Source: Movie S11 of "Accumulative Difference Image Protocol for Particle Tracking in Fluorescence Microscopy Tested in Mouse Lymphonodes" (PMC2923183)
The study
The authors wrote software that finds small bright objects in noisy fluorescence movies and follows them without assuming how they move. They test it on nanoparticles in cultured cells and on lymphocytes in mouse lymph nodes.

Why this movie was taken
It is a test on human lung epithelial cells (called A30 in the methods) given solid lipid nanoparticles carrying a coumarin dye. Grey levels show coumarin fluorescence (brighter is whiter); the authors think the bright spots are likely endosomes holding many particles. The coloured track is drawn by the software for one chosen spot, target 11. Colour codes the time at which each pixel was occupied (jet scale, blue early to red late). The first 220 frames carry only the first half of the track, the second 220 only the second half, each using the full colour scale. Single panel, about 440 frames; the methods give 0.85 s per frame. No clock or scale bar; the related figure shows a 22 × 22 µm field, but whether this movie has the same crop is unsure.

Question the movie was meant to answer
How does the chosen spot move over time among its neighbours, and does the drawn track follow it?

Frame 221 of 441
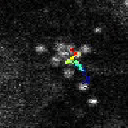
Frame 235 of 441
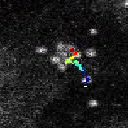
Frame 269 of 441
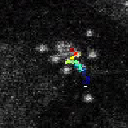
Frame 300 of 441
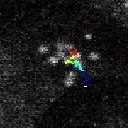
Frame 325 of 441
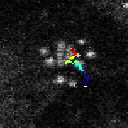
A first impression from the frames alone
A long-resident row vesicle sits at the track's endpoint, so the last step may be a hand-off rather than target 11 arriving. Seen: coumarin signal already borders the final track pixels at frames 221-300, while the time code still puts target 11 far away. A row vesicle occupied nearly this place from frame 1. At frame 428 a distinct vesicle stands beside the red section, and signal stays there to 441. Inference: signal flanking the endpoint does not show that target 11 reached it. The software may have switched to the resident, with the vesicle beside the red section being the real target. This weakens the notes' claim that the track is followed to its end.

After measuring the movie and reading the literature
Tracked vesicle really arrives; the resident moves away
In the one event filmed, the recording without the drawn track shows that the chosen vesicle very probably does reach the end of its track, while the vesicle that had been sitting there slides aside and the one beside the red section is a third vesicle.

Limits first. This is one event in one recording, and vesicles carry no individual mark. My tracker recovered 4 of 4 curved synthetic exchanges but mislabelled 3 of 3 in which two vesicles passed straight through each other or swapped within one frame. A one-frame swap therefore cannot be excluded.

The first reader saw that a row vesicle already sat at the end of the drawn track and suspected that the software had jumped to it, leaving the true target beside the red section. S11 alone cannot settle this, because the coloured pixels hide the place. Movie S4 is the same recording without the track and aligns with S11 at a correlation of about 0.98.

The seen part holds. The resident, number 4 in Fig. 5A, is within 3.2 px of the endpoint at every sampled frame up to 401, while target 11 is 28 px away at frame 221 and 11 px at 301. A separate vesicle does stand beside the red section at 428.

The inferred part is not supported. All 12 of 12 vesicles pair identically when followed forward from frame 1 and backward from the end, and the endpoint spot joins target 11. Three of three single-frame refits agree. A different linking method agrees for target 11 and its three neighbours at 4 of 4 scales, though it loses or mixes some outlying vesicles. From frame 381 to 441 target 11 goes 4.5, 3.2, 1.7, 0.7 px from the endpoint while the resident goes 1.4, 2.8, 4.4, 6.2. Target 11 stays at least 5 px from all three neighbours and its largest second-half step is 1.4 px. A straight pass-through over 3-24 frames should show a merged image; in 144 of 144 synthetic cases it did, beyond anything in the real frames, with the reservation that the synthetic frames were not refitted.

The reader's counting test is met only in part. Within 6 px the mean count rises from 2.2-2.3 to 3.0-3.45, but within one vesicle width or less it does not, because one occupant replaces another. That replacement explains why the signal looked unchanging. Other points against: target 11 dims near frame 361, and some overlay times match it poorly.

I put the direct arrival at about 94%. The paper names interactions at 320-440 and claims low ambiguity; Fig. 5C rings the endpoint. Its claim survives this check. Why the resident moved is untested. The nearest paper opened, PMC4731515, describes endosomes meeting and parting in root hairs. Nothing new remains: this is a resolved doubt.

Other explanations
A. The software jumps to resident R4: about 2%. For: R4 held the place until about frame 381. Against: at 441 R4 is 6.2 px away and target 11 is 0.7.
B. The real target is m6: about 1%. For: bright and adjacent from about frame 420. Against: m6 traces to another frame-1 spot (38.5, 36.5) and approaches from below left while target 11 is already 3.2-1.7 px from the endpoint at 401-421.
C. An unseen swap among indistinguishable neighbours, most likely near frames 345-365: about 3%. For: crowding, dimming, and my tracker's demonstrated blindness to straight or one-frame swaps (3 of 3 missed). Against: a pass-through should merge the images, which is not seen; a one-frame swap needs two steps of 5 px or more against a largest second-half step of 1.38 px (though such a step would be recorded as no step at all).
D. Overlay bleed explains the signal: excluded as main cause; the spots are in overlay-free S4, though chroma bleed does tint neighbouring pixels in S11.

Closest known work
PMC2923183 (source, opened): same event, same claim of low ambiguity; what I add is only a check of that claim with the neighbours' tracks. PMC4731515 (opened, matching passages): late endosomes in root hairs approach and part without fusing; similar close encounters, but plant cells and no question of a track endpoint. PMC6209235 (opening of abstract only): dense small-object tracking with merged detections; general problem only. Nothing biological is left as new.

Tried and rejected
Registration with equal x and y scale failed; an anisotropic fit worked. Reading vesicles through the S11 overlay was dropped. Colour-to-time decoding was kept only as a rough check. The tracker alone was rejected as proof after it missed 3 of 3 straight or one-frame synthetic swaps, so a merged-image test was added. Literature searches found nothing closer.

